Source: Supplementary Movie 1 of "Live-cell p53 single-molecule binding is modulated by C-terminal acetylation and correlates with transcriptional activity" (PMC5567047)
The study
The authors track single molecules of the transcription factor p53 in living human cells, with and without DNA damage from ionizing radiation, and compare p53 behaviour with transcription of its target genes.

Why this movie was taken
It is the basal example, with no irradiation; a companion movie shows cells after irradiation. The cells are MCF-7/6/Hp53, a breast cancer line stably expressing HaloTag-p53. A very low dose of the fluorescent ligand HaloTag-TMR labels only a few p53 molecules, so single molecules can appear as bright spots. Inclined illumination, 561 nm laser, 5 ms exposure per image, 10 frames per second, shown in real time; the printed clock runs from 0.0 to 49.9 s. Left: raw data. Middle: maximum projection of the whole movie, blurred with a Gaussian filter. Right: raw data with tracks superimposed by TrackMate software (magenta circles and red lines; colours not explained separately). The yellow outline is not explained. No scale bar.

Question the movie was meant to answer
How do individual p53 molecules behave over time in an unstimulated cell?

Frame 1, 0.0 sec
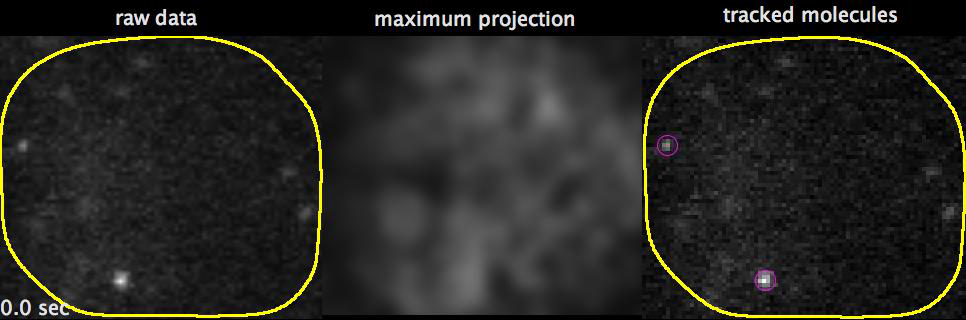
P53 is a transcription factor that works mainly as a tetramer. It diffuses through the nucleus, samples DNA through brief, mostly nonspecific contacts, and stays longer where it binds chromatin well, including the response elements of its target genes. In unstressed cells, MDM2 normally keeps p53 scarce by ubiquitinating it for degradation, though this line also stably expresses HaloTag-p53. Because TMR marks only a few copies, the spots sample a much larger, unseen p53 population. The movie probes how long individual molecules stay in place without irradiation. At ten images per second, a chromatin-bound molecule should reappear at the same site, whereas a free one should move away between images.

At the start, the outlined region, probably the nucleus, holds few distinct p53 spots. One is bright and compact near the lower edge and a weaker one lies near the left edge; both are tracked. Their compactness suggests they barely moved during the 5 ms exposure, so they may be bound, but a single image cannot give a residence time. Fainter, untracked spots may be p53 that is moving or out of focus. The patchy projection sums up the whole movie, so it suggests uneven p53 detection over 50 s rather than the distribution now.

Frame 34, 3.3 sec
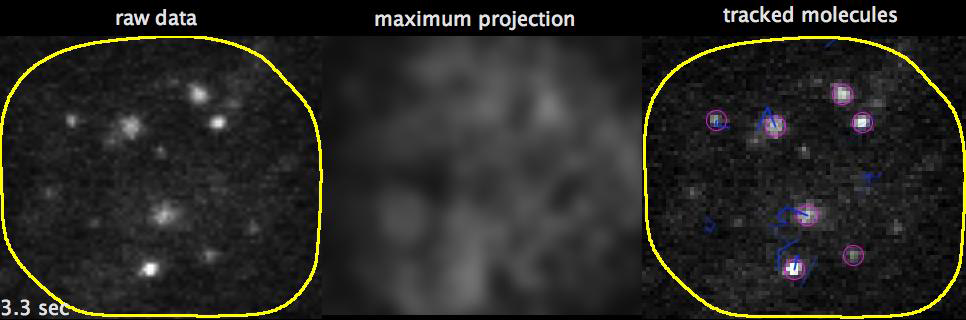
P53 is turning over quickly at the places where it can be seen: labelled molecules appear, shift and vanish, and none holds one site through the interval. The bright molecule near the lower edge wanders along a looping track and is lost at the edge of the outline by 0.8 s, so its compact look at the start did not mean binding; a 5 ms exposure can also make a moving p53 look sharp. Later tracks are mostly short and jagged, with changes of direction, as expected for diffusion interrupted by brief chromatin contacts, though the software could also join two different molecules. The clearest pauses last about half a second: one toward the left from 1.8 to 2.3 s, and one right of centre from 2.6 to 3.0 s.

Tracked spots swing between one and eight per image and number seven at 3.3 s. Changes this fast do not mean p53 accumulation; more likely, labelled molecules enter and leave focus or dyes switch in and out of dark states. Blurred spots are probably p53 moving or slightly out of focus.

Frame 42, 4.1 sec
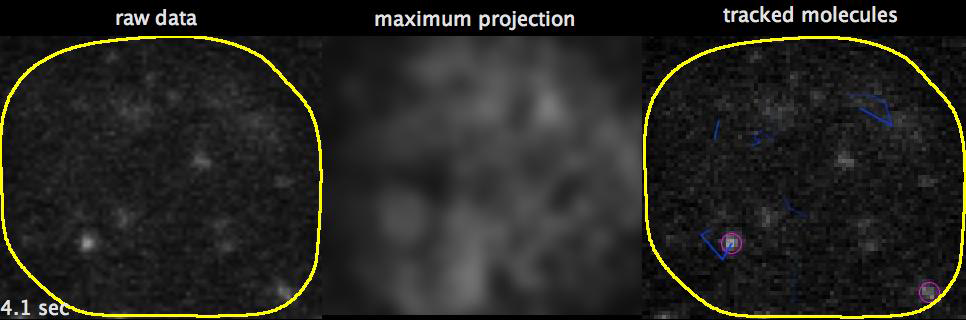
P53 alternates between moving and pausing for a few tenths of a second, and no molecule visible here settles for the whole interval. The central molecule holds almost the same position from 3.3 to 3.4 s, shifts by 3.6 s, and is no longer tracked at 3.7 s. The molecule toward the upper left takes longer steps at first, then stays within a small area from 3.6 to 3.8 s before disappearing by 4.0 s. Such slowing would fit brief sampling of chromatin, mostly nonspecific, though local crowding could also confine p53. Another molecule, near the lower left, shifts little between 3.7 and 3.8 s, jumps by 4.0 s, and is still tracked at 4.1 s.

Tracked molecules fall from seven to two, with a brief rebound to six at 3.7 s. This supports the earlier view that counts reflect visibility, not p53 abundance. A track's end could mean release and faster diffusion, loss of focus, or dye blinking or bleaching, so these pauses are not yet residence times.

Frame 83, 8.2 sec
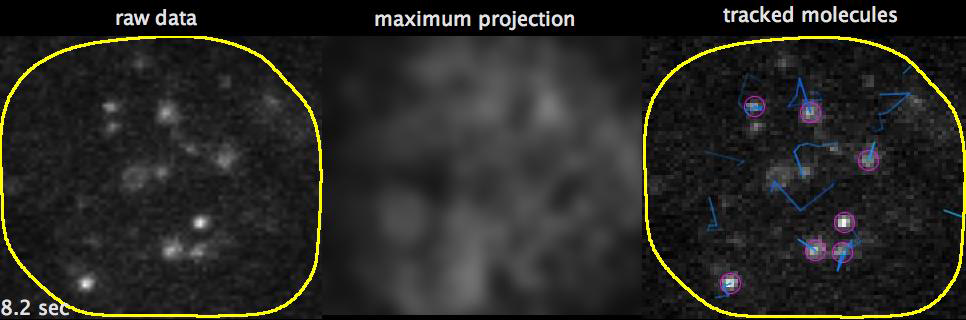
Individual p53 molecules keep exploring the nucleus, mixing long displacements with confined episodes, and one near the centre stays put for about a second. It settles by 6.7 s, shifts only slightly through 7.7 s and is gone at 7.8 s, as expected for p53 held on chromatin, though slow or crowded diffusion could look similar. Farther up, p53 wanders within a larger area from about 6.5 to 7.6 s, which looks more like confined diffusion. By contrast, the central molecule at 4.8 s has just made one long, straight displacement, and p53 in the upper nucleus at 8.2 s carries longer steps again.

Detected p53 is mostly in the upper half of the nucleus at 5.5 s but extends into the lower half by 8.2 s, where three tracked molecules lie close together. With so few labelled copies, this probably reflects chance sampling rather than p53 relocating or clustering. Tracked numbers vary between two and ten without a lasting rise. The broad, ring-like spots are probably p53 above or below focus, so movement in depth likely ends some tracks.

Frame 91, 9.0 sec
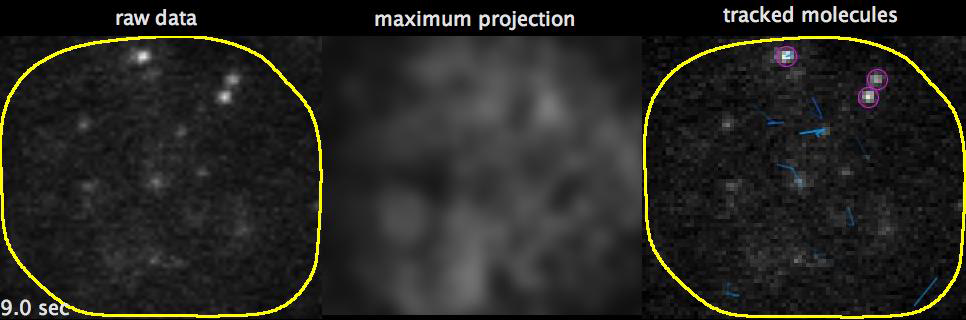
P53 molecules pause at different places and for different times before moving on or dropping from view, and every molecule tracked at 8.2 s has lost its track by 9.0 s. The longest pause here is near the lower left, where a molecule stays within a small area from 8.2 to 8.6 s and is gone at 8.7 s. Small shifts within such a pause would fit p53 held on mobile chromatin, but slow or confined diffusion could look similar. By contrast, a molecule near the lower right makes one long step between 8.6 and 8.7 s, as expected for p53 not held by chromatin.

The group of three in the lower half has gone by 8.5 s, apart from one molecule that has moved slightly upward. This supports chance encounters within the focal plane over a lasting p53 cluster. At 9.0 s the three tracked molecules lie near the top; one has barely moved since 8.9 s, too briefly to establish binding.

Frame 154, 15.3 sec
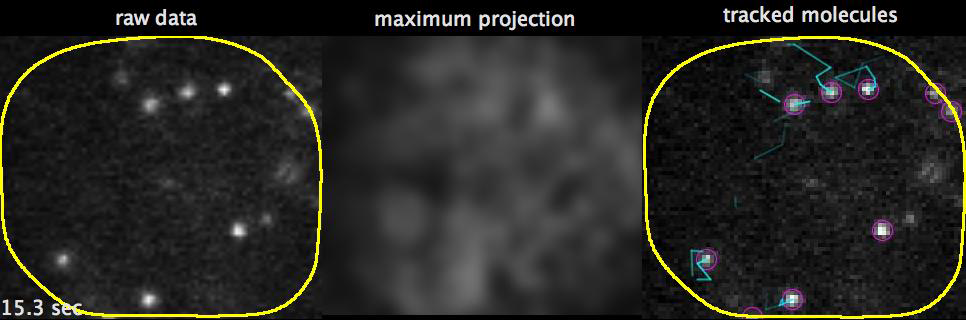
Single p53 molecules keep sampling the nucleus rather than settling, and the stops seen here last less than a second. Just inside the top edge, p53 stays within a small area from 9.4 to 10.2 s, although overlapping neighbours could share that time. Another upper molecule is similarly confined from 11.9 to 12.6 s before stepping away. In the upper right, a molecule makes a long step just before 11.9 s, slows for about 0.3 s beside a second p53 and then moves on, as expected if chromatin briefly holds a diffusing molecule. By contrast, two of the three upper molecules at 15.3 s carry long, bent paths, more like diffusion.

p53 is detected in that upper-right area in about half the images from 10 to 15 s, near the brightest patch of the projection, but at shifting positions; at 14.2 s only broad blur and one faint spot lie nearby. This suggests repeated visits rather than one lasting occupant, though chance remains possible. From 13.5 s p53 also keeps reappearing near the bottom edge, with gaps and shifts. Tracked numbers fall to three at 14.2 s and reach nine at 15.3 s, again without indicating a change in p53 abundance.

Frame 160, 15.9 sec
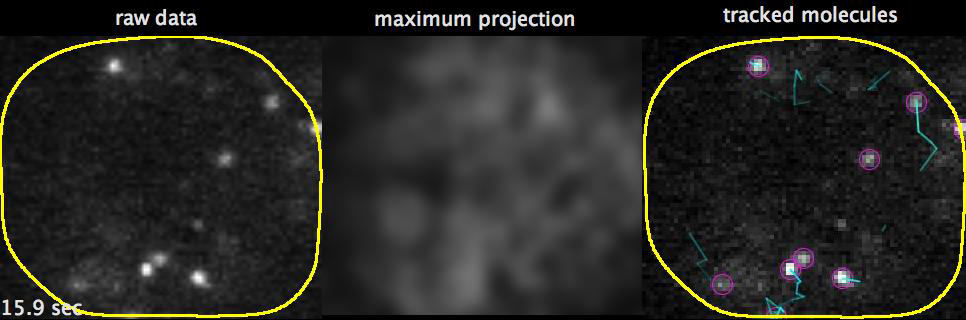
Mobile p53 still dominates, but near the bottom of the nucleus labelled p53 stays detectable in every image of this 0.6 s interval. A bright molecule there barely shifts from 15.7 to 15.8 s, then moves inward by 15.9 s. Slow diffusion interrupted by brief, weak chromatin contacts would explain this, though two molecules run close together here, so the software could have swapped their identities. At 15.7 s the bright signal is elongated, either from overlap or motion.

Elsewhere, the lower-right molecule makes only a tiny step by 15.4 s and is gone at 15.5 s, another short pause with an unknown ending. Near the right edge, a molecule steps, nearly stops, goes undetected at 15.7 s, and its track resumes at 15.8 s. It may have left focus or blinked, but a different p53 could have been joined to the track. Tracked numbers fall from nine to two and return to nine within 0.6 s, which strengthens the view that counts reflect visibility.

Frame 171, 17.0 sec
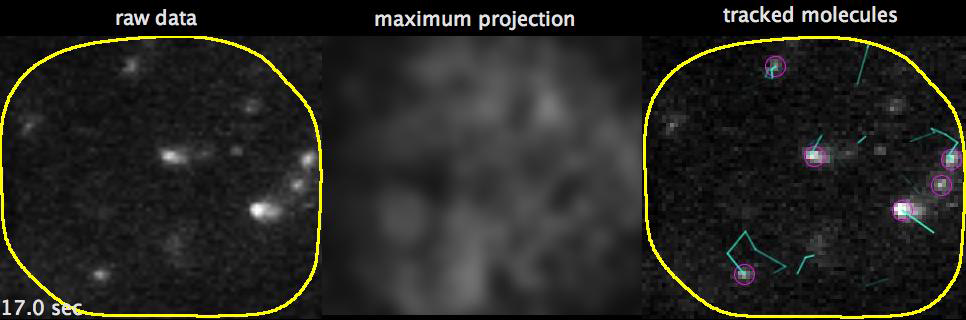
P53 shows both behaviours at once here: one patch near the upper left keeps local p53 for about half a second, while molecules elsewhere roam. From 15.9 to 16.4 s the upper-left tracks stay tightly tangled. Only blur remains there at 16.6 s, then a spot returns almost to the 16.4 s position by 16.8 s. Brief chromatin contacts with rebinding nearby could explain this, but two molecules overlap there from 16.1 s, so identities may be swapped and this is not one molecule's residence time.

The central molecule barely moves at first, then takes long steps by 16.3 s, as if released into diffusion. It goes undetected at 16.4 s and its track resumes nearby at 16.6 s, possibly with another p53. A lower-right molecule drifts outward until 16.3 s and is lost at 16.4 s. At 17.0 s, two bright spots have dim tails, from movement during exposure or an overlapping neighbour. Tracked numbers dip to two and recover to six, again a visibility effect.

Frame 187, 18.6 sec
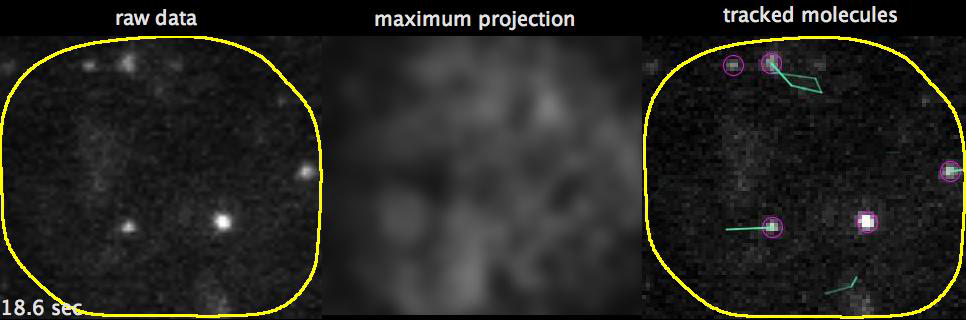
Near the right edge, p53 is repeatedly detected while most other molecules move on or are lost. A spot there shifts little from 17.0 to 17.3 s, moves slightly by 17.5 s and stays close by at 17.8 s, though the nearby tracks include longer excursions. Only faint blur remains at 18.1 s, but compact signal returns nearby at 18.3 and 18.6 s. Brief chromatin contacts with local rebinding could explain this. So could confinement if the outline is the nuclear border, and neighbouring molecules make identity uncertain.

Elsewhere, the lower-right molecule zigzags inward and is untracked at 17.3 s. Near the bottom, another barely differs in position between 18.1 and 18.3 s, then its track turns inward and ends before 18.6 s, which fits a short pause followed by release. The bright p53 at 18.6 s has no visible track yet; blurred signal close to that place at 18.3 s suggests it may have entered focus, so binding cannot be inferred.

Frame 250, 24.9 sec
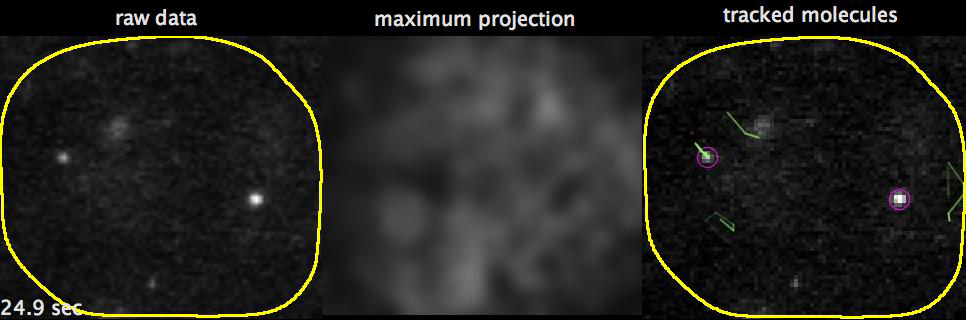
P53 continues to visit sites rather than occupy them, apart from local stops of well under a second. The bright p53 of 18.6 s is reduced to a slightly displaced blur by 18.7 s, so it gives no evidence of stable binding; it probably moved out of focus rather than simply bleaching in place.

The best candidates for a pause lie on the left side of the nucleus. One p53 lingers in a small area there from 19.8 to 20.4 s, and another appears nearby at 24.2 s and is still within a small area at 24.9 s. Weak chromatin contacts or confined diffusion would explain both. Near the lower left edge, p53 is detected at almost the same place at 21.8 and 22.8 s, but no tracked p53 is there at 22.0 or 22.4 s, so this looks like return or replacement rather than one bound molecule.

Near the right edge, looping tracks at 22.8 and 23.8 s suggest p53 exploring a confined area, while a central molecule at 20.7 s carries a long path, as expected for diffusion. Tracked numbers vary between zero and eight and average about three; the bright p53 at 24.9 s is again trackless.

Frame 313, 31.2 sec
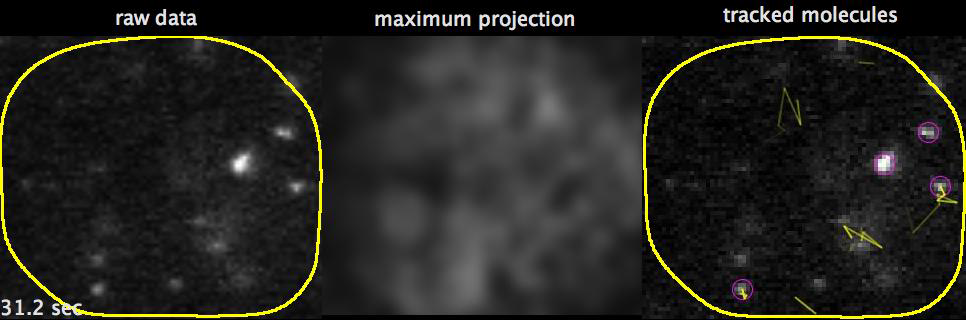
P53 remains mobile overall, with local episodes of about a second. The molecule on the left seen at 24.9 s stays local until 25.4 s, shifting slowly inward before it is lost, which makes about 1.2 s since 24.2 s; mobile chromatin or slow confined diffusion would both fit. Near the bottom, p53 is present from 27.6 to 28.5 s, but two molecules lie side by side there at 28.0 s and overlap, so this is not one molecule's residence time. Neither bright spot remains at 29.1 s, which argues against a lasting cluster.

Lower right of centre, p53 lies at nearly the same position at 29.1 and 30.2 s. A track curves in from farther away between these times, and no p53 is tracked there at 30.0 or 30.1 s, which supports return or replacement over one bound molecule. Near the right edge at 31.2 s, a track goes from a long step to tight turns, as expected if chromatin contacts or crowding briefly slow p53.

The elongated p53 spot at 31.2 s has no trail and is about three times as bright as a typical compact one. It could be overlapping molecules, motion during exposure, or possibly a complex carrying several dyes. Near the lower left edge, a fainter p53 has been present since 30.9 s.

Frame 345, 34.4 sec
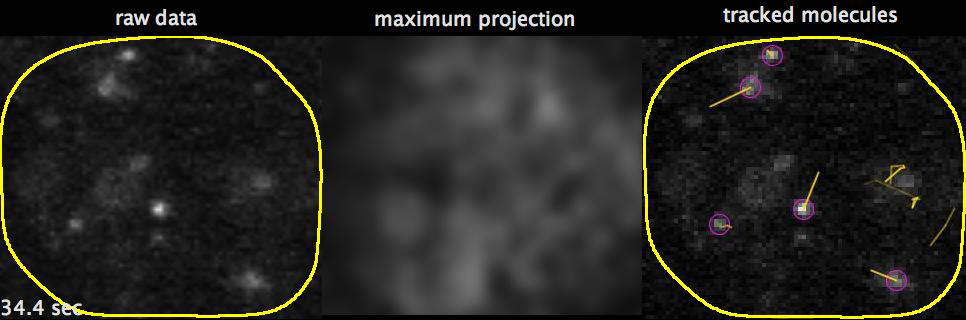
Most p53 is still roaming, but near the lower left of the nucleus one site keeps p53 in every image until 32.9 s, two seconds after it appeared and the longest stop so far. Its trail is a tight knot, and it is abruptly gone at 33.0 s without leaving blur. Binding to slowly moving chromatin would fit, though whether at a target gene is unknown. Neighbours pass close to it at 31.3, 31.7 and 32.6 s, which leaves room for replacement, and either release or bleaching could have ended the stay.

Near the right edge, p53 first keeps to a small area until about 31.7 s, and long steps mark the tracks there by 32.8 s, as expected when weak retention gives way to diffusion. The bright p53 of 31.2 s was mobile too: a trail leads away from its position by 31.3 s. Two adjacent molecules right of centre remain side by side from 33.9 to 34.3 s, a short shared pause, and only blur is left there at 34.4 s, when the central molecule has just made a long step, consistent with diffusion.

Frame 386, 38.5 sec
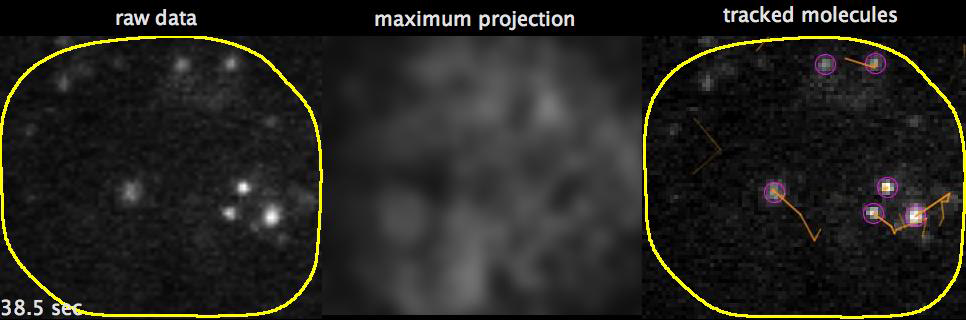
Two places in the nucleus now hold p53, one of them the clearest sign so far of stable chromatin binding. Right of centre, a compact spot appears at 36.2 s and stays in virtually the same place in every image through 38.5 s, 2.3 s in all, with almost no visible trail. Diffusing p53 would hardly return so exactly each time, so attachment to slow-moving chromatin is likely, though its DNA sequence is unknown and replacement by another labelled copy remains possible.

Left of centre, p53 is also present in every image from 36.6 s but moves more. It keeps to a small area until 37.9 s, is blurred from 38.0 to 38.3 s, and is sharp again at 38.4 s a short way off. One p53 on mobile chromatin leaving and re-entering focus would explain this, but another molecule steps in beside the blur at 38.3 s, so identity is uncertain.

By 38.5 s two other p53 molecules lie beside the right-of-centre one, but their long, bent tracks show recent arrival, so that group looks like a chance meeting. Near the centre, p53 pauses from 35.5 to 35.9 s, then takes long steps upward by 36.4 s, as expected after release.

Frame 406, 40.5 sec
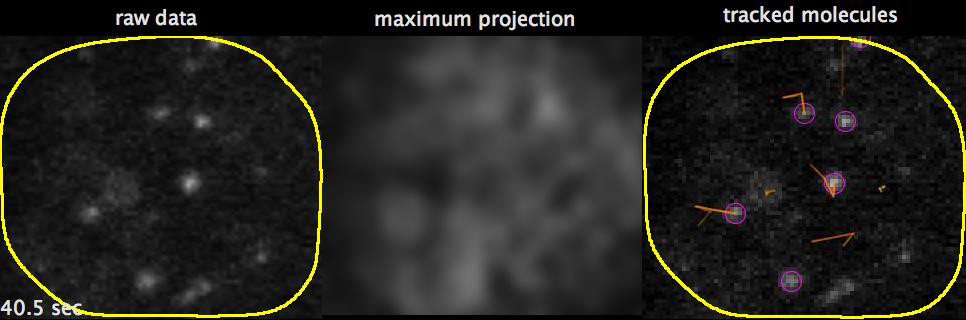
One p53 molecule ends a four-second stay by vanishing at once, while p53 left of centre keeps its place but slips out of focus. The right-of-centre p53 holds its site until 40.3 s, extending its stay to 4.1 s, with jitter small enough to fit attachment to slowly moving chromatin. Other p53 molecules come close without remaining: one overlaps it around 38.8 s, and a pair beside it at 39.5 s has gone by 39.8 s, which supports a chance meeting over a lasting cluster. At 40.4 s it is gone without any blur, so bleaching or release into fast diffusion explains the loss better than a slow drift out of focus.

Left of centre, p53 stays sharp within a small area until 40.3 s, shifting more than the other, as expected on more mobile chromatin or through local rebinding. Its trail shows arrival by long steps, but blurred p53 was already at this site, so the software may have joined a passing molecule to it and capture from diffusion is not secure. At 40.4 s the spot spreads into blur at the same place, which fits p53 moving in depth while still held. The bright p53 now between the two sites has its own trail, and need not be either molecule.

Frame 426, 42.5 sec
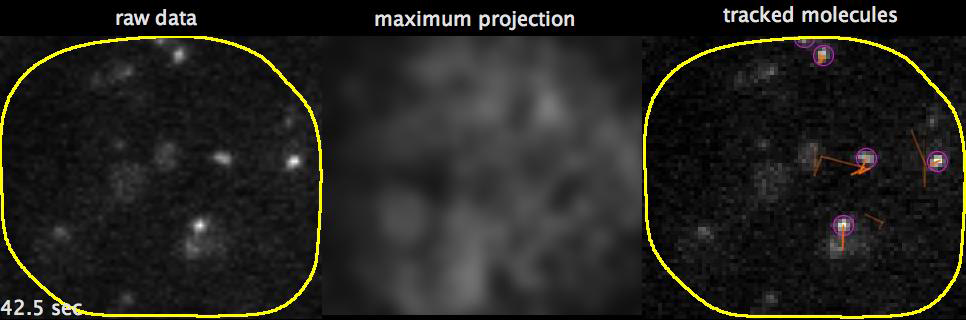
P53 near the top of the nucleus shifts from searching to staying put. It zigzags into place by 41.1 s, then holds a small area in every image through 42.5 s, 1.4 s so far, with only slight shifts and almost no recent trail. Capture by slowly moving chromatin is likely, though confinement near the nuclear border could contribute.

The central molecule shows weaker retention: it zigzags locally until 41.2 s, takes long steps rightward by 41.5 s and is untracked at 41.8 s. Chromatin may have held it only through brief, repeated contacts. The p53 at 42.2 s arrives on a different track by a long step, then slows into a small tangle.

Left of centre, signal remains at the earlier site in every image. Sharper molecules overlap it from 40.7 s and two lie side by side at 41.2 s, but by 41.3 s only the soft spot is left, and it stays there through 42.5 s. Blur that persists in one place suggests p53 held slightly out of focus rather than released, although exchange between molecules is possible. No spot stays at the right-of-centre site vacated at 40.4 s.

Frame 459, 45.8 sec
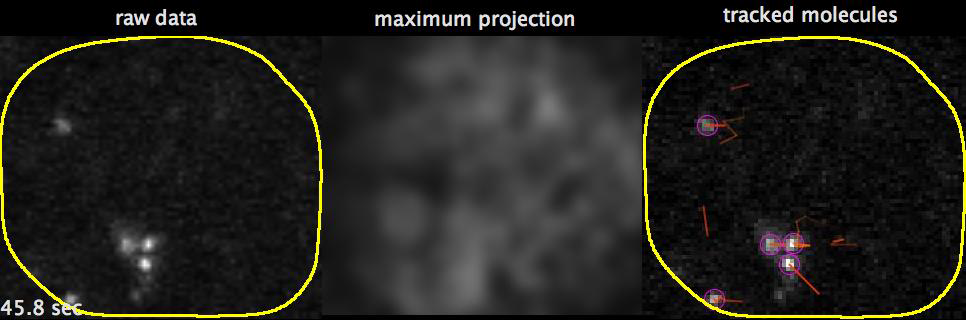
Two long p53 stays end abruptly here, while other p53 passes from local pauses into long displacements. Left of centre, the out-of-focus p53 keeps its place until 43.0 s and is gone at 43.1 s. Labelled p53 had been at or near that site in every image since 36.6 s, 6.4 s in all, though more than one molecule may have contributed. The top p53 barely shifts through 44.0 s, extending its stay to 2.9 s, and is absent at 44.1 s without blur. Such sudden losses fit bleaching or release into fast diffusion.

The central p53 keeps mostly to a small area from 42.9 to 43.8 s, fades to blur, reappears at 44.2 s and takes one long step at 44.4 s, then slows again until about 45.0 s. Just below it, another molecule makes a tight tangle by 43.6 s, zigzags, and its apparent continuation takes longer steps by 45.2 s. Near the right edge, p53 stays local from 43.5 to 44.3 s. Weak, repeated chromatin contacts alternating with diffusion would explain these, though crowding could also restrain them.

At 45.8 s three p53 molecules lie close together in the lower nucleus. Their trails show recent arrival from elsewhere, which favours another chance encounter over an assembled complex.

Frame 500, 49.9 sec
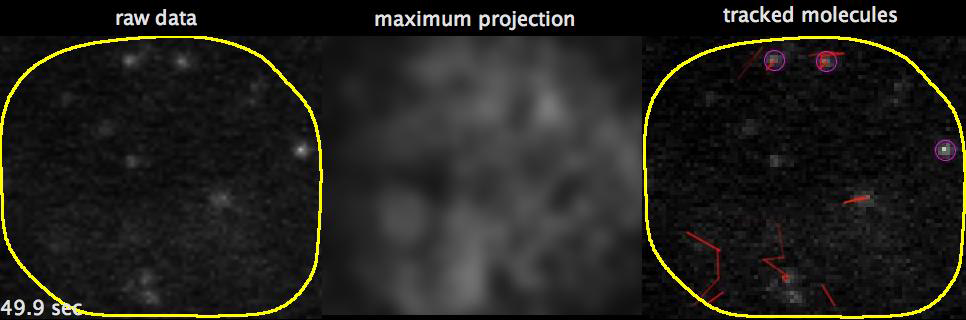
One more p53 molecule is probably captured, for at least three seconds, while its neighbours keep diffusing. Right of centre, a short distance from the site bound there earlier, a compact spot absent at 46.8 s appears at 46.9 s and then stays within a small area, shifting slightly as expected on mobile chromatin, though confined diffusion or replacement is possible. Another p53 comes beside it at 49.7 s and probably overlaps it at 49.8 s, when the spot roughly doubles in brightness. At 49.9 s a softer, untracked signal of about the usual total brightness remains at the site, so the movie's end, not an observed release, cuts this stay short.

The group of three has broken up by 46.5 s, yet p53 is often detected in that part of the lower nucleus afterwards, at changing positions and with long trails. Repeated visits fit better than a lasting complex. Near the top, p53 lies at similar places at 47.8 and 49.9 s, but neither spot is tracked there at 48.5 s, which suggests return or replacement.

Over 50 s, basal p53 mostly roams and pauses briefly, with occasional stays of roughly two to four seconds and one site occupied for about six. Whether any of these were at target genes, or whether irradiation changes them, cannot be judged here.

